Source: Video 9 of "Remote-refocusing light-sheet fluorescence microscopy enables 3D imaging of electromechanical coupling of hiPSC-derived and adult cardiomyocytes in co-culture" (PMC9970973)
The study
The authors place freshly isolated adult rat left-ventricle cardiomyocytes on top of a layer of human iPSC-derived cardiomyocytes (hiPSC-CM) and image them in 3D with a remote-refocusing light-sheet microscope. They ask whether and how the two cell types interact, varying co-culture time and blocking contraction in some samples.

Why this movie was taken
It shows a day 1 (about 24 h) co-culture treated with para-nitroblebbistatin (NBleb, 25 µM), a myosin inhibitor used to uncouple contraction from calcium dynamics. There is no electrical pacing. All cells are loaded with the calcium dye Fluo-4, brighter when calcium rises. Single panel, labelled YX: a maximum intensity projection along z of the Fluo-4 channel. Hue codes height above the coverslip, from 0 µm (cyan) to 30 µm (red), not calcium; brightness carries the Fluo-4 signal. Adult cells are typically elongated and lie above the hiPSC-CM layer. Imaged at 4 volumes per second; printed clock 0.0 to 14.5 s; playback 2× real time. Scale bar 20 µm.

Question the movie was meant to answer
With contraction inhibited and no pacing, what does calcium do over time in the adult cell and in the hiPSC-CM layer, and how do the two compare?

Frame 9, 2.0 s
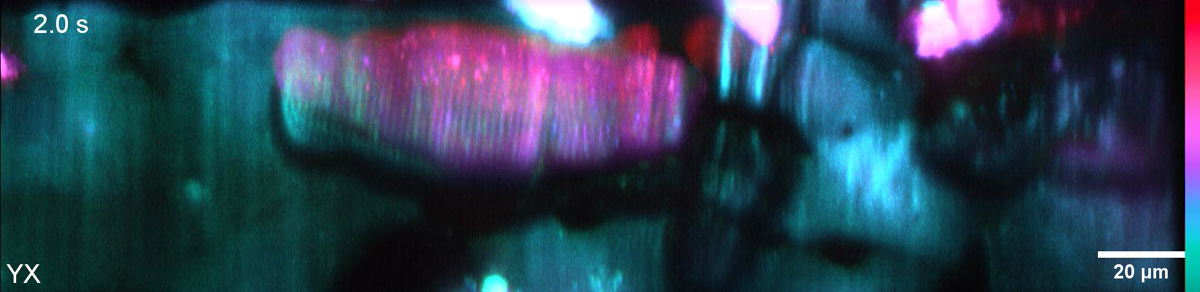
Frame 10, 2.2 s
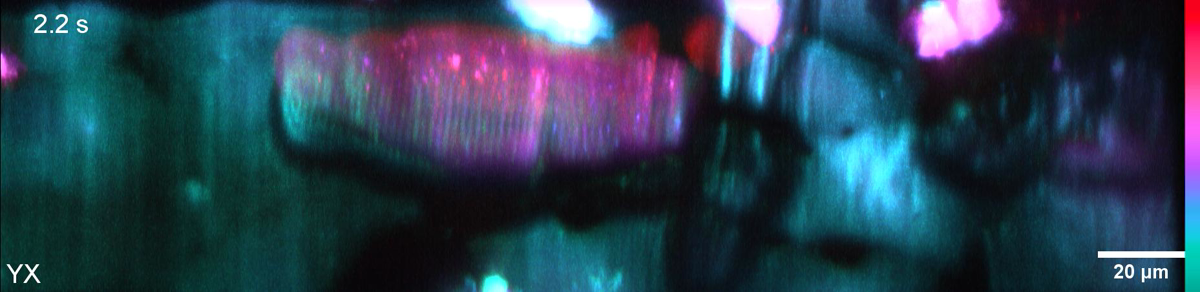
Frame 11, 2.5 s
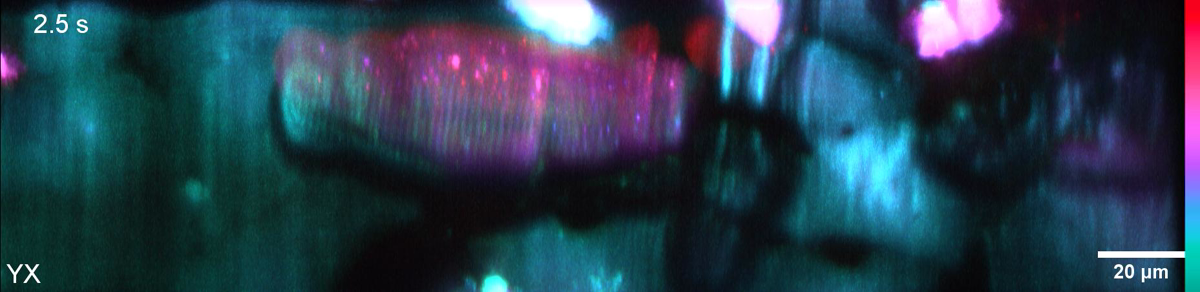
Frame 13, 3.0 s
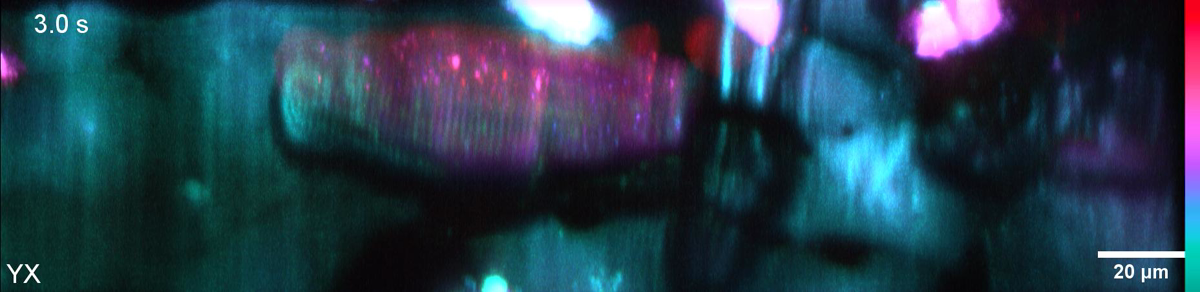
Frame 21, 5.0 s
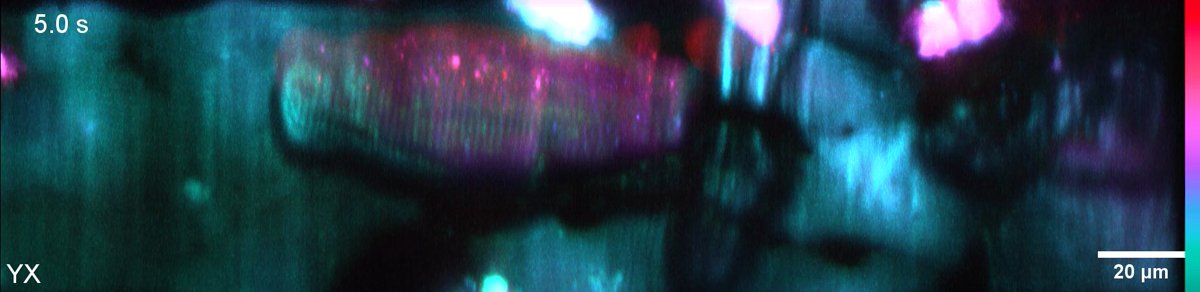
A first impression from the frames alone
The unpaced rhythm may be regular to well below the 0.25 s sampling interval. Frames: the adult fires at frames 9, 29 and 49, exactly 20 volumes apart. Each beat is also sampled at nearly the same point of its decay: by my notes, just under 40%, 36% and 34% above rest one volume after onset, then about 20%, 20% and 19%. Inference: on a decay this steep, even a 0.1 s timing shift should change those values clearly, unless beat size changed to compensate. The period therefore seems to sit very near 5.0 s, perhaps within several tens of milliseconds. Knowledge: spontaneous beating of small hiPSC-CM groups usually varies from beat to beat. Such clock-like slow firing, at a round 0.2 Hz, suggests a stable entrained pacemaker, a larger beating sheet outside the field, or an unrecognised periodic trigger. Two intervals are too few to decide.

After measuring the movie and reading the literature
Three evenly spaced beats, too few for significance
One unpaced heart-cell co-culture fired three times about 5.0 seconds apart (two equal intervals, in one cell and one recording), perhaps even to within a few hundredths of a second, but published stem-cell heart clusters are steady enough that two matching intervals are no surprise.

What could not be tested comes first: the firing order of the two cell types, the stimulator record, plane-level timestamps, and true beat-to-beat variability. The claim rests on two intervals in one cell in one recording.

The adult rat myocyte in this unpaced, contraction-blocked co-culture fires at 2.0, 7.0 and 12.0 s, 20 volumes apart both times, and hiPSC regions step up in the same volumes in 3 of 3 beats. The beats were sampled at similar points of their decay: the rise above rest one volume after onset is 21.0, 21.3 and 21.2 grey levels, and two volumes after is 12.2, 12.4 and 12.1. The fall in relative values (36, 35, 33%) comes from a rising baseline. The ratio of the onset volume to the next stays near 1.52, and a second rendering agrees. Frames 20 apart do not share noise, so it is not a spliced loop. Frame 29 is brightened about 11% and needed correction.

Precision below a volume is less certain. With equal beat sizes the shifts are a few tens of milliseconds at most. With beat size free, some onset phases exclude 0.02 s while others permit 0.05 s; 0.1 s is permitted only in poorly fitting settings. Several measurements go against identical sampling: omitting frame 29 gives 4.84 and 5.15 s, quarters of the cell disagree, and beat 3 decays slightly faster; the depth profile after beat 2 is flatter. My injection test failed beyond 0.05 s.

The paper already gives the 5 s period, plots the beats and reports 4-14 s spontaneous periods in hiPSC-CM. In 2 of 2 comparable light-sheet movies successive intervals differ by 0.1-0.3 s, so equal intervals are not a general property of the preparation or microscope. Published hiPSC clusters have a 3% CV and successive differences of about 1.4% of the interval. If that scales to 5 s, an inference, agreement within 50 ms would occur about half the time; under the jitter of the neighbouring movies it would be less common.

A hidden stimulator is unlikely: each field was filmed before pacing, and 2 s pacing does not divide 5 s. Locking to the volume cycle is not excluded for this field, though the other movies do not show it.

I conclude that this is ordinary spontaneous activity and that two intervals agree largely by chance (about 80%). That the sheet paces the adult cell is inferred. Minutes-long recording with plane timestamps would measure the true jitter. The regularity is visible in the published trace and adds little.

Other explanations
1. Unrecognised electrical trigger, about 4%. FOR: near-equal intervals at a round number; electrodes in the chamber. AGAINST: each field was imaged first without pacing, and listed co-culture pacing is 2 s; 5 s is 2.5 stimulus periods, so fixed 1:n capture at 2 s cannot give two equal 5 s gaps. No step between beats stands out in the field-mean trace (inspected, not a formal test). Stimulator record not available.
2. Locking to the volume or light cycle, about 5%. FOR: interval close to a whole number of volumes. AGAINST: mirror-based scan, no sample motion; two other 4 volumes/s movies have unequal, non-integer intervals. Not excluded for this field; needs a changed volume rate.
3. Display or splice artefact, under 2%. AGAINST: independent noise, same timing in Video 8.
4. Real timing shifts over 50 ms hidden by compensating beat size, about 15%, overlapping the main explanation. FOR: allowed by some onset phases; regional and decay disagreements. AGAINST: needs matched compensation; the worst-case settings fit poorly overall.
5. Adult cell firing on its own clock, or leading the sheet, about 5%. AGAINST: paper calls adult cells usually quiescent. Order of firing is unresolved here.

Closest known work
Nearest: PMC9970973 (source, opened): same recording, gives the 5 s period and plots the trace. Left as new: only the equality of two intervals below 0.25 s, which is conditional.
PMC6773847 (opened at passages): hiPSC beating clusters, CV 0.030, SDNN 26 ms, SDSD 11 ms at 1.26 Hz; same kind of steadiness, but faster, and no adult cells.
PMC5684290 (opened at passages): model fitted to cardiomyocyte-pair data; fluctuation falls quickly with cell number and the more stable cell sets the rhythm. A simulation, no hiPSC-adult co-culture.
PMC8178324 (opened at passages): mouse and hES clusters; hES cluster intervals 0.75-3.9 s; notes clustering did not always reduce CV, which goes against assuming a large sheet must be steady.
PMC3123623, PMC4735644: search hits only, not opened.

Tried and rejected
Depth-resolved timing inside the onset volume (Video 8 XZ and YZ): 13-23% of pixels saturated in onset volumes and no clear rest-to-fired boundary, so no sub-volume clock could be read.
Video 9 frame 29 uncorrected: rejected (one-frame brightening). Omitting it leaves beat 2 undetermined (4.84/5.15 s, beat 2 about 40% larger).
The 2-3 ms bootstrap SD: rejected; bounds and a shared waveform make it too small, and the injection test failed beyond 0.05 s.
Small steps in Video 5 (frames 18, 49, 65, 97, 113), roughly on a 16-frame (2 s) grid, the pacing period: confined to the bright cell regions; the low-resolution Fig. 5c trace shows no obvious matching beats. Possibly compression refresh, not proven; not used as evidence for or against pacing.

